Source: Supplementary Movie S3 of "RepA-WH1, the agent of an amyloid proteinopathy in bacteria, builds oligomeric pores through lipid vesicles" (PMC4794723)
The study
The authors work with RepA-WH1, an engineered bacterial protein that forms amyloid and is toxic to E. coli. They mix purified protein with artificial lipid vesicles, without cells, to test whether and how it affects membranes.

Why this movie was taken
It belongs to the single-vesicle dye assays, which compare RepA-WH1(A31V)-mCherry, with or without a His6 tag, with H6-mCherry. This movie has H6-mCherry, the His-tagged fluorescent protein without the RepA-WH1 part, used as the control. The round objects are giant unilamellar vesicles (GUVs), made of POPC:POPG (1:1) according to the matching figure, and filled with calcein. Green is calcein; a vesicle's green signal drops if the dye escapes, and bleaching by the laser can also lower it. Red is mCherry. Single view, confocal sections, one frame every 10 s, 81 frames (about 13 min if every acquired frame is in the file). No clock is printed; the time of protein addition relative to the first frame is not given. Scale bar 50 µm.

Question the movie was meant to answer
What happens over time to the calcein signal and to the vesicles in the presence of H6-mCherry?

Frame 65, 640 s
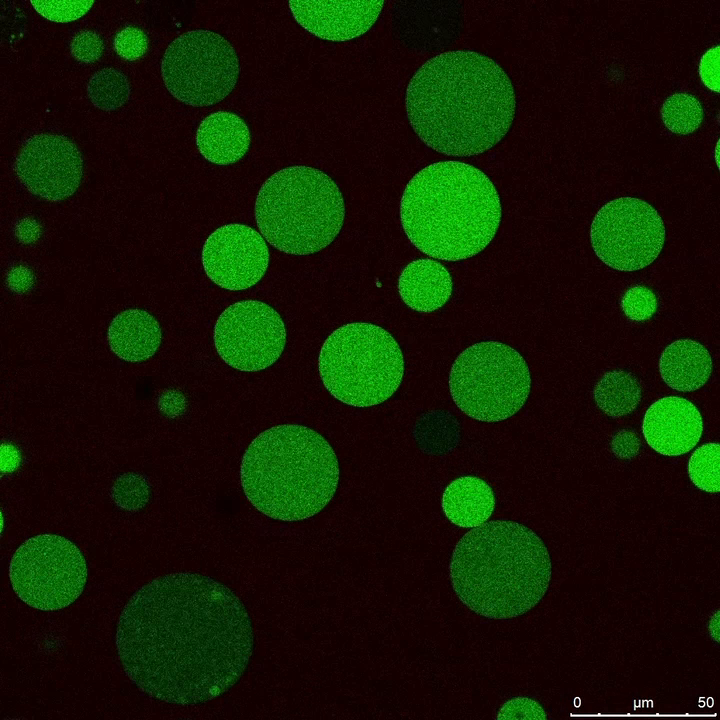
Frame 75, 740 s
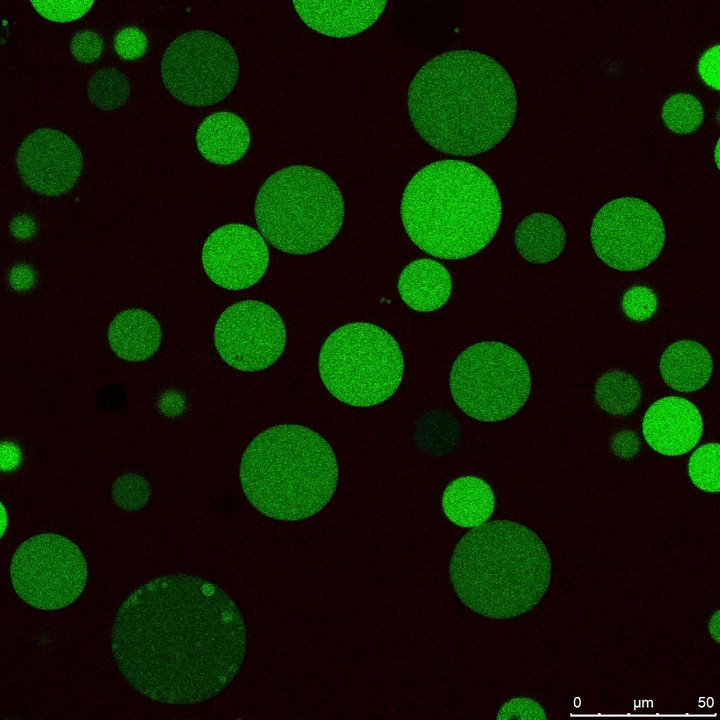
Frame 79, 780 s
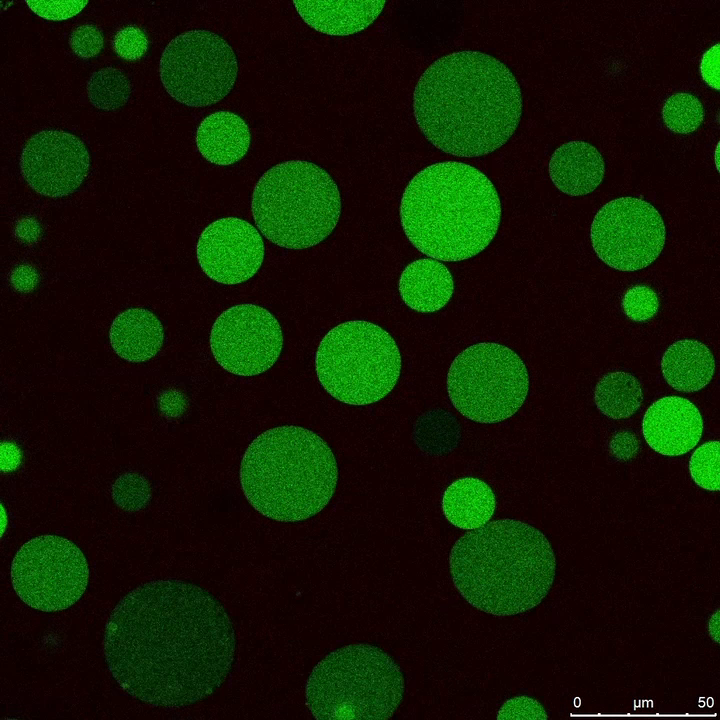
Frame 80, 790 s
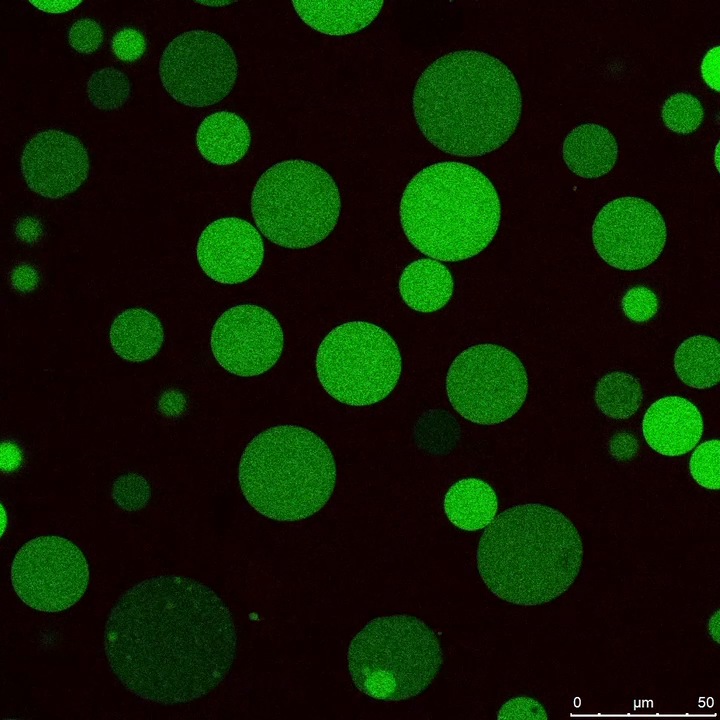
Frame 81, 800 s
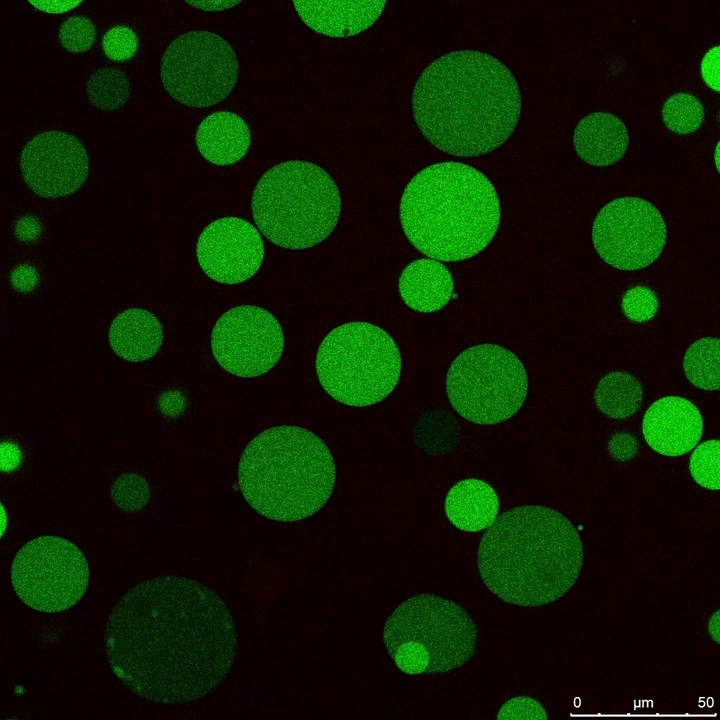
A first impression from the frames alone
An emptied membrane fills with H6-mCherry, then holds it when the bath is diluted, so a leaky vesicle may have resealed. Seen: this vesicle loses calcein from 220 to about 260 s, is a disc darker than the bath, then becomes indistinguishable from it. When the bath H6-mCherry signal falls by roughly 30% at 780-800 s, it reappears in the same place as a disc brighter than the bath. Inference: the opening once passed a 28 kDa protein but is now closed or so narrow that protein is kept for at least tens of seconds. The membrane therefore survived, and leakage was probably a transient, self-healing event. Slow permeability without true closure remains possible, because only 20-30 s of dilution were recorded.

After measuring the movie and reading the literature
Leaked vesicle keeps protein briefly; resealing not shown
One lipid vesicle that had lost its green dye filled with red protein and stayed redder than its surroundings when the bath dimmed at the very end, but its hole was slow enough, and two other vesicles that were still filling also held their red, so resealing is not needed to explain it.

First, what is missing: no late second dye, no long washout, and no second clear bright disc. Whether this vesicle resealed cannot be tested in the movie.

What is seen is sound. One small vesicle loses its calcein within about 50 s from frame 23, persists as a red-excluding disc, and fills with H6-mCherry over some 200 s. In the last frames the bath red falls from 19.4 to 14.0 while calcein stays level, which suggests a change in the bath rather than less light; its cause is undocumented. Inside, red is 18.6 against a local 13.5 at frame 81. The ratio of 1.38 exceeds all 1,346 blanks, maximum 1.19; frame 80 alone does not. The patch is blocky but updated, and a faint disc is present earlier.

Resealing does not follow. Filling took 89-100 s, whereas the bath fell in 20-30 s, so even an open hole of that size leaves the lumen redder. The movie also contains a control. Two other emptied vesicles at the top edge were still filling, and so still open, up to frame 78. During the drop their red hardly changed: 11.2 to 10.8 while the bath fell 18.9 to 14.9, and 15.6 to 15.6 while it fell 18.5 to 13.3. Both of the two held. Only the second rose above its bath, to 1.17, within the range of blanks.

The numbers do not settle it. They depend on how much of the optical section is vesicle. At 75-80%, as protein-free discs suggest, an open hole fits better (rms 0.49-0.52 against 0.78-0.84 closed). At about half, the value fitted from this vesicle's own filling, the open model predicts only 16.5-16.8 against 18.4 observed, and closure fits better. I put an open, slow hole at 65% and closure at 25%.

In S2, nine of nine measured dye-emptied vesicles take up RepA-WH1(A31V)-mCherry, five fitted at 180-570 s. S2 has no sudden drop, and S1 is uninformative.

The paper does not show refilling or trapping. It calls the control inert, though its legend reports 14% leaked GUVs and Figure 2c shows H6-mCherry leakage of LUVs at high concentration. Whether H6-mCherry caused this leak is untested. The nearest opened paper used the same lipids and a late second dye, and found both resealing and lasting small pores. This remains a single ordinary example, open or sealed undecided.

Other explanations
1. Hole closed before the drop (resealing), about 25%. For: k = 0 to 0.02 fits well at 50% share (rms 0.51-0.56); the vesicle's own filling fit gives that share. Against: poor at 75-100% share (0.78-1.13), although bleaching in a closed vesicle could mimic part of this; still-filling vesicles hold their red too.
2. Another vesicle moved in, about 5%. For: wider disc, small displacement. Against: excess disc there from frames 51-60 on; the neighbour drifts too.
3. Compression or illumination artefact, about 5%. For: blocky patch; frame 80 within blank range. Against: frame 81 beyond 1,346 blanks; pixels updated; calcein level.
Protein stuck inside the vesicle cannot be excluded.

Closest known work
Nearest: PMC8188222 (opened). POPC:POPG 1:1 GUVs, the same lipids; after electroporation some reseal, others keep submicroscopic pores (>13 nm) that admit dyes and dextrans slowly; a second dye added 5-10 min later separates them. Same: lipids, slow filling, surviving membrane. Differs: electric pulse and a real second-dye test. Left as new: only that spontaneous leakers in a protein control fill and lag likewise.
PMC8323123 (opened): light-triggered transient pores, influx tau 3.35 min, dilution leaves cargo enclosed, taken as closure. Same logic; deliberate trigger and dilution.
PMC10919074 (opened): residual oil and charge asymmetry leave POPC/POPG GUVs leaky after poration; possible relevance to emulsion-made GUVs, untested here.
PMC4794723 (source, opened). PMC7854711 and PMC11481189: search results only.

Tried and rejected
Laser or focus loss as cause of the red drop: calcein level (6). Frozen blocks: pixels change (6). Bath mottling: 1,346 blanks (19). Disc at (225,508), never calcein-filled here, falls with the bath (12.6 to 8.5, frames 79-81; 15).
Tested and not usable as retention cases: early leaker (55,636), 12.7 vs 11.5, but residual calcein (25); upper-right spot (616,66), 16.6 vs 15.2, calcein present (25). The (168,10) vesicle reaches 1.17 at frame 81 (37), but this is below the largest blank (1.19), no distinct bright disc is visible, and another vesicle arrives beside it. The leaker near (655,66) moved away from its ROI.
Earlier statement corrected: I first said the top-edge leaker gave no retention test; it does serve as a control for a hole still open. Its section share is unknown.
A check gave no output; replaced by 15.

